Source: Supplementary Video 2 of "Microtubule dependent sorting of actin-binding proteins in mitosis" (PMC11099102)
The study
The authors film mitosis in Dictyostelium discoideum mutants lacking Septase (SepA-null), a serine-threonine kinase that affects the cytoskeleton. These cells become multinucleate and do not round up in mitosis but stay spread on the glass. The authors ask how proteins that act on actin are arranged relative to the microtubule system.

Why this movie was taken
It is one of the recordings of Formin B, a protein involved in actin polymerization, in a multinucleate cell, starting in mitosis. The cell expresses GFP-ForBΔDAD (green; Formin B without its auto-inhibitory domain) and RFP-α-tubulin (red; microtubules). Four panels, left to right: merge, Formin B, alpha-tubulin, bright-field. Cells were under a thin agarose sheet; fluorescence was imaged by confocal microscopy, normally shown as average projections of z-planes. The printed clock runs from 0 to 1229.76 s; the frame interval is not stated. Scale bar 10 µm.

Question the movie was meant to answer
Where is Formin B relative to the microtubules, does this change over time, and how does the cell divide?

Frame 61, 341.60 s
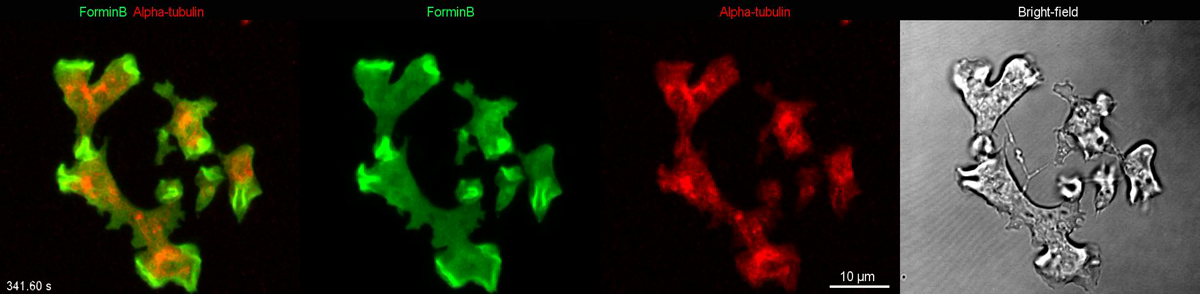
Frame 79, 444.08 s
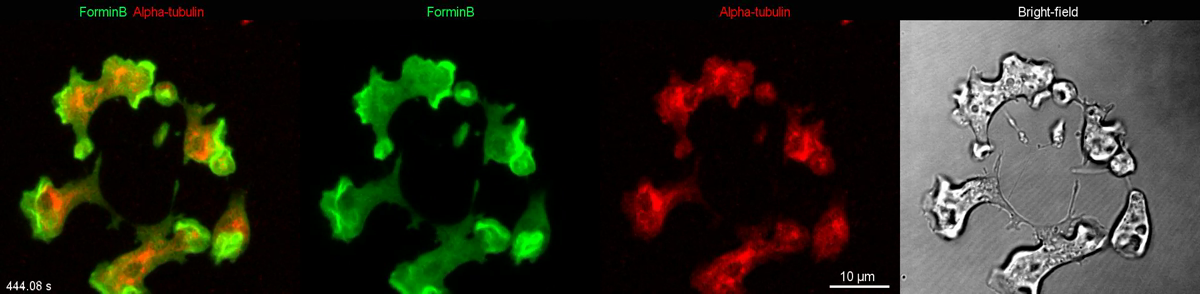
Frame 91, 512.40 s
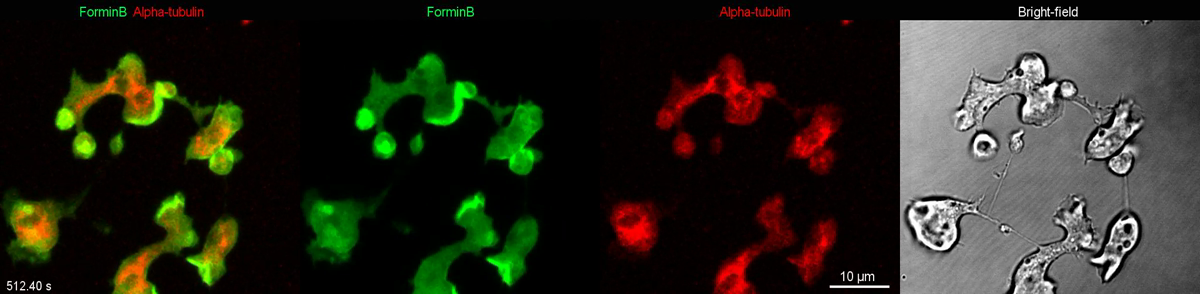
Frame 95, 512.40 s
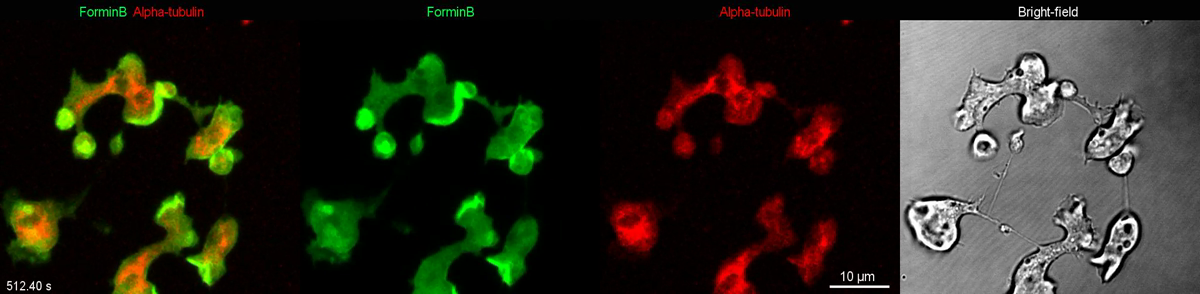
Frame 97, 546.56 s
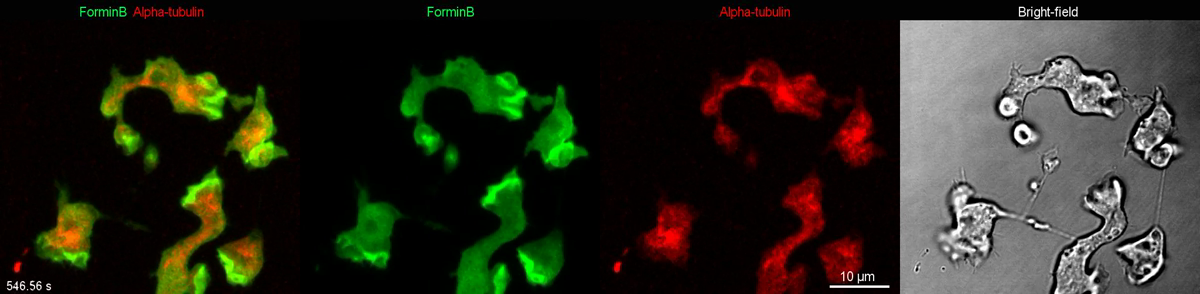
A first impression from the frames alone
A shed tail without a clear aster stays motile and polarizes Formin B for minutes. Frames: the Formin B-rich end of the upper left piece's tail becomes a stalked bud by 478-512 s. It is shed, then crawls and forms fronts, for example at 854-922 s, and is still changing shape at 1230 s. It has weak scattered tubulin and no obvious aster or dark nuclear area. Inference: Formin B polarity can be sustained without a local centrosome, unlike the aster-linked pattern in mitosis. Known: cytoplasmic fragments of motile cells can crawl, so the link to Formin B is the newer part.

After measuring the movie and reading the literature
One shed cell piece crawls; Formin B polarity unproven
One small piece pinched off a dividing amoeba kept crawling for about ten minutes, but its Formin B was hardly more uneven than in a passive round piece, and the movie cannot show whether it lacked a nucleus or a centrosome.

Two tests that the claim needs come first. Whether the piece lacks a centrosome or nucleus cannot be tested here: there is no such marker, the automatic void score overlaps with nucleated cells, and a compact tubulin spot recurs. Whether Formin B is polarized beyond thickness was tested and came out mostly against: with saturated pixels removed, contrast relative to tubulin exceeded a passive round body in 1 of 18 isolated frames, against 16 of 16 in a nucleated cell; the gradient did so in 1 of 18, against 9 of 16.

What is seen is one motile piece. The tail of the upper left part rounds up at 478-512 s, spreads at 581 s while tied by a stalk and thin sheet, becomes isolated at about 615-649 s and pulls in the remnant by about 752 s. It has half the area of a nucleated neighbour, touches it without visible gain of label, and from 786 s covers 18.5 µm of path, 7.4 µm net. It is 1 of 3 shed bodies followed; the two round ones stay still.

One measurement favours the first reader. The weak ForB:tubulin asymmetry points towards the next centroid step in 12 of 13 intervals (mean cosine 0.59, permutation p=0.001). But a protrusion moves the centroid anyway, and a thin protrusion may exclude tubulin, so this does not prove ForB recruitment. The direction is remembered for one interval (0.43) and lost by the second (-0.07). A nucleated cell gives nearly the same (0.38, -0.06), so my earlier impression that the fragment turns faster is withdrawn. The clearest fronts, at 581-615 s, precede isolation. The bright patches at 922, 1196 and 1230 s are also bright in red and partly saturated.

The source paper states that ForB leaves the asters late in cleavage, stays in protrusions, and marks fronts and cups of daughter cells. Figure 2, this recording, stops at 478 s; Figure 1 shows no crawling fragment. The nearest opened paper, PMC7349700, reports an anucleate Dictyostelium remnant making directed protrusions. None of the three other movies showed a crawling piece; one ends too early to tell.

I conclude that a shed piece crawled. This is most likely an ordinary motile fragment. Formin B polarity sustained for minutes without a centrosome is not supported: the duration was contradicted, the enrichment is barely above the control, and the centrosome was not tested. What remains new is one ForB-labelled case in one recording.

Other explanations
1. Thickness, folding or tubulin exclusion from thin protrusions accounts for the ForB pattern. For: contrast equal to the round body (1.45 and 1.45), green follows red, late spots bright in both channels. Against: direction agrees with the next step, and ratio fronts are visible in some frames (786-888, 1059 s). About 0.45.
2. The piece holds a centrosome, small microtubule centre or nucleus. For: recurrent tubulin spot, overlapping void score. Against: no lasting round void, no star of filaments. About 0.2; not excluded.
3. Polarity inherited through the stalk: possible at 547-615 s, when it was still connected. Against later: direction memory is gone by two frames. About 0.1 after 717 s.
4. Repeated frames or re-centring: excluded, one frame per time point, and motion measured after the last jump.
Rivals overlap and do not sum to 1.

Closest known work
Nearest opened: PMC7349700 (passages). An anucleate remnant of a multinucleate myosin-II-null Dictyostelium cell 'directed protrusions toward the major part' and reintegrated. Same: nucleus-free piece makes protrusions. Differs: cortexillin marker, rejoins the cell.
PMC11099102 (source, opened): ForB at fronts and cups of daughter cells after the aster pattern ends; no fragment discussed.
PMC9016623 (passages): same SepA-null system; only a binucleate fragment.
PMC9179490 (passages): Dictyostelium migrates more slowly under nocodazole; cites Euteneuer & Schliwa 1984 on motile fragments without microtubules (reference title only).
PMC3086868 (passages): nothing relevant.
PMC5800805: search listing only. Körber 2023, cited by the source, not found in the searches.
Left as new: one ForB-labelled shed piece that stays separate and crawls for about ten minutes.

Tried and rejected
Tubulin peak/median as an aster test: the three classes overlap. Automatic void score: cannot exclude a nucleus. First masks at 752 and 956 s took in a neighbour; replaced by boxed masks. One nucleated-cell mask (820 s) and merged round-body masks dropped. ForB/tubulin level over time: rejected, red was bleach-corrected. My first claim that the fragment turns faster than a nucleated cell: withdrawn after a check. Fusion with the central cell: no step in total GFP. Not possible here: nuclear or centrosome marker, z-stacks, an independent volume dye, nocodazole, laser-cut pieces.

